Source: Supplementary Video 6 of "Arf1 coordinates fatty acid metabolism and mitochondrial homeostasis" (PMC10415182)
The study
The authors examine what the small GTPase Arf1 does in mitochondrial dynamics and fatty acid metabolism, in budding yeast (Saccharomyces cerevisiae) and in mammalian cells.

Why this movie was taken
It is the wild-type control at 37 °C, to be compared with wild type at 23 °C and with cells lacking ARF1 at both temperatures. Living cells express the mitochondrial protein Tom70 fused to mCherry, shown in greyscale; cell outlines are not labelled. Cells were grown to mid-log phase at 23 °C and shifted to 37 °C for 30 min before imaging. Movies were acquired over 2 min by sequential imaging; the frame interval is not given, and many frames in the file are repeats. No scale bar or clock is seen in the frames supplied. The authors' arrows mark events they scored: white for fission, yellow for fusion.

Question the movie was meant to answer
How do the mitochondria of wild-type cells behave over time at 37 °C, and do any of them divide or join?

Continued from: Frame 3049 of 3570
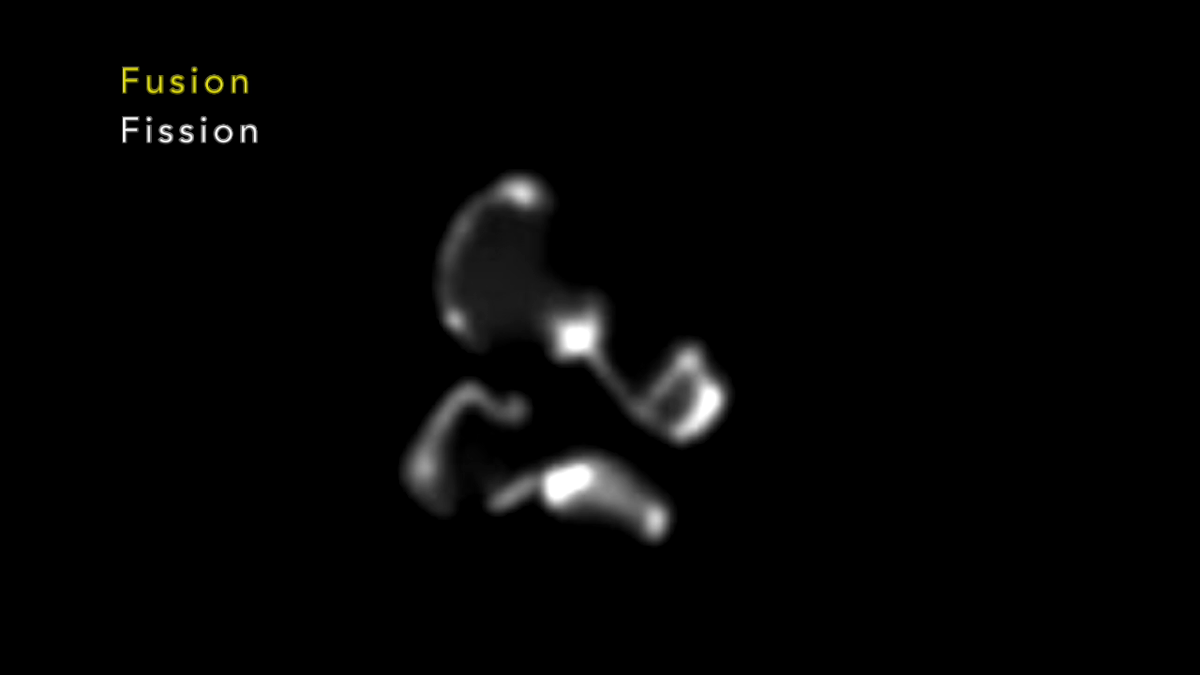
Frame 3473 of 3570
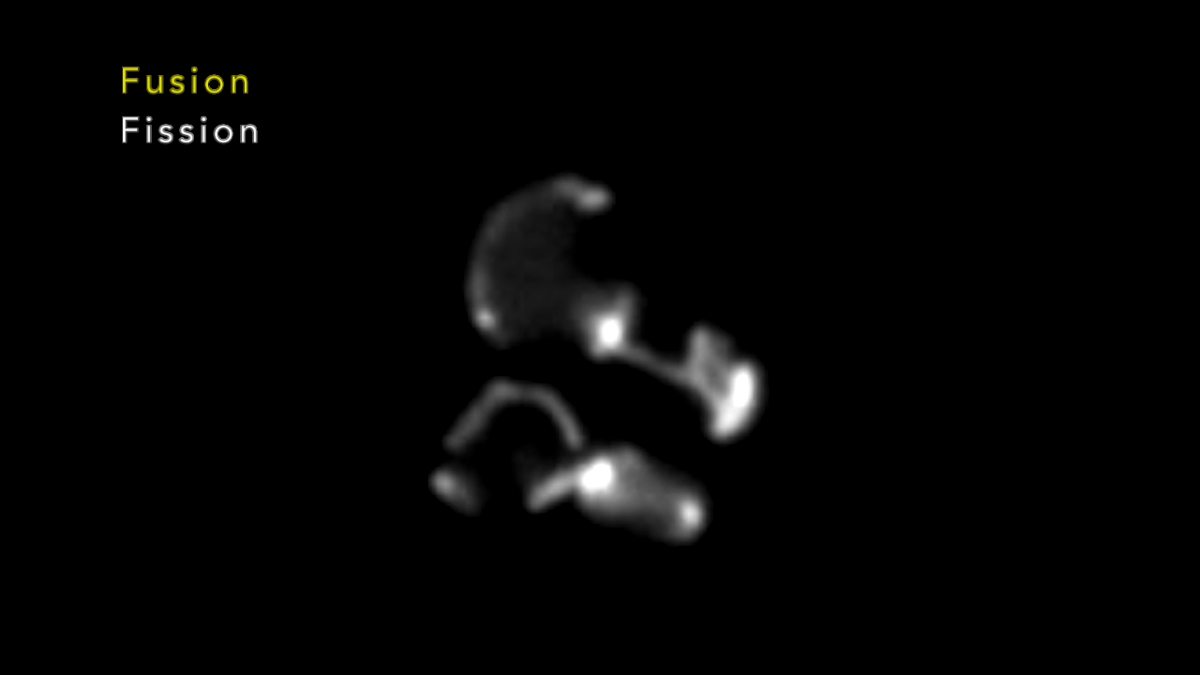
The bent tubule thins almost to breaking at two places along its length and recovers at both, and the authors now score both sites as fission. Its limb first dims to a faint link with the lower bulb and recovers, at the place they scored as fusion in the first pass, so they evidently read a cut followed by refusion there. The bend then thins sharply and soon recovers too, with no fusion arrow. Dnm1 scission followed by Fzo1-driven refusion of neighbouring ends would explain such quick reversal. However, neither site goes fully dark: about a quarter and a sixth of the dimmer side's signal remain, each for roughly four images. A tubule that constricts without being cut, or tilts out of focus and back, fits as well. The bend is the stronger case, since bright tips flank it.

Late in the interval the tubule separates from the bulb more completely, without a fission arrow, as its free end swings down to the broad body's bright patch, stopping just short. Tension from that movement may help the cut.

The broad body's narrow arm keeps a dimmed but unbroken neck for much of the interval before brightening again. The node's thin link holds throughout. Being a replay, this adds no independent events.

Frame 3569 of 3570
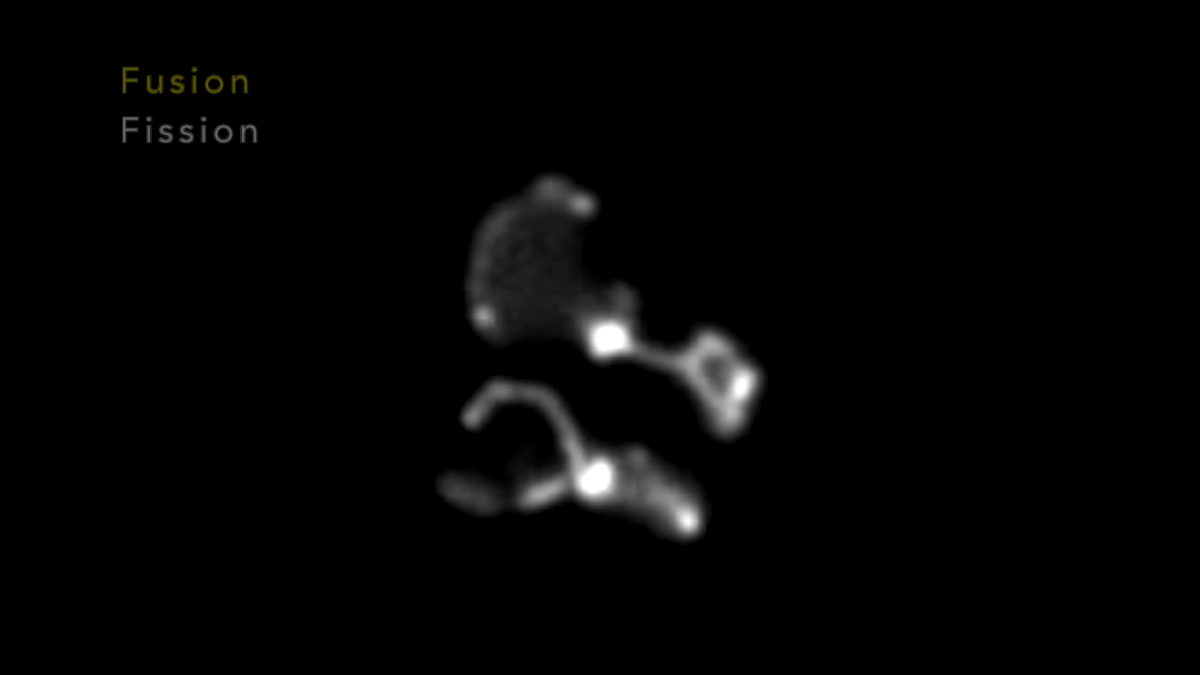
The bent tubule completes its exchange of partners: its tip closes the last gap to the broad mitochondrion's bright patch at once and stays joined, while its opposite end, already parted from the bulb, draws back. Here the cut comes before the join, the reverse of the first clip, so neither reaction seems to need the other to go first. Fzo1-driven outer-membrane fusion fits the lasting continuity, though overlap with the bright patch remains possible. The bulb dims and stretches toward the broad body's narrow arm but stops short. As the end of the replay, this adds no new event.

Across the three clips, wild-type mitochondria at 37 °C both divide and join within about 2 min while staying largely tubular. Opposing fission and fusion are therefore probably active after mild heat stress, although selected cells cannot show that their rates balance. Whether Arf1 supports either reaction can be judged only against the ARF1-deleted cells and the 23 °C controls.

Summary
Budding yeast remodel their mitochondrial network through opposing reactions: in other work, Dnm1 constricts and, with Atg44, cuts tubules (PMC11423663), while Fzo1 and Mgm1 join outer and inner membranes. Tom70-mCherry traces the outer membrane here, so it reports breaks and connections but not matrix mixing. Each of the three wild-type clips represents about 2 min and is replayed. Each pass holds about 60 distinct images, so they are probably about 2 s apart; frame numbers are not elapsed time.

In the first clip (frames 265–1297), a swollen mitochondrion joined a slender tubule early, then separated from its original arm late. In the second (1393–2433), a C-shaped tubule parted from one arm, briefly reconnected and parted again; its opposite arm and a separate crescent each merged with a small dot. In the third (2529–3569), a bent tubule thinned to faint links at two places and recovered, finally left its lower bulb, and joined a broad mitochondrion. The mitochondria stayed largely tubular throughout, so mild heat caused neither wholesale fragmentation nor collapse into one closed net within these intervals.

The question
Partly answered. Wild-type mitochondria at 37 °C keep moving and reshaping, and some very probably divide and join. The authors score one fusion and one fission in the first clip and two of each in the second and third. The best fusion and fission are in the first clip: the join persists and the late gap stays open (frames 689–777, clearer at 1217–1297). The third clip supports another lasting join and a complete separation (2953–3041, replayed at 3473–3569), though no arrow marks that separation. Its two scored fissions are weaker, because a dim link remains at each. The second clip's events (1817–2433) are also weaker, because dim tubules change depth and one break reverses. Neither matrix mixing nor the proteins responsible were visible.

Selected cells give no rates or balance; other work found on average only 0.28 fissions per wild-type cell in 3 min (PMC12215465), under different conditions. The companion movies of wild type at 23 °C and of ARF1-deleted cells at 37 °C also carry both kinds of arrow, so any effect of temperature or Arf1 needs counts rather than these examples.

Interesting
First, mitochondria exchanged partners: one segment joined a new neighbour and left its old one, with the join first in the first clip and the cut first in the third. This could redistribute contents without changing mitochondrial number. I am moderately confident in the exchange; two examples cannot show coupling. Volumetric imaging with photoactivated matrix GFP and labelled Dnm1 would test it.

Second, contacts and breaks were often reversible. In the second clip a gap that was open for about half the pass closed for about four images and reopened, the crescent touched its dot and nearly let go before joining, and the severed rod met the opposite arm and left again. Severed ends might rejoin through Fzo1, or tethering might be tried several times before fusion, but confidence is low, since loss of focus is equally plausible. Fast z-stacks in wild-type, dnm1Δ and conditional fzo1 cells would distinguish these.

Third, the looped piece kept its thin link throughout, whereas other necks parted. Thinness alone may therefore not determine cutting; ER contact might. In respiring yeast, Dnm1 makes stable constrictions without ER contact, whereas most fission sites carry both Dnm1 and an ER-contact protein (PMC12215465). The persistence is fairly secure, the cause a guess. Labelling Dnm1 and ER alongside mitochondria could test whether either predicts which necks break.

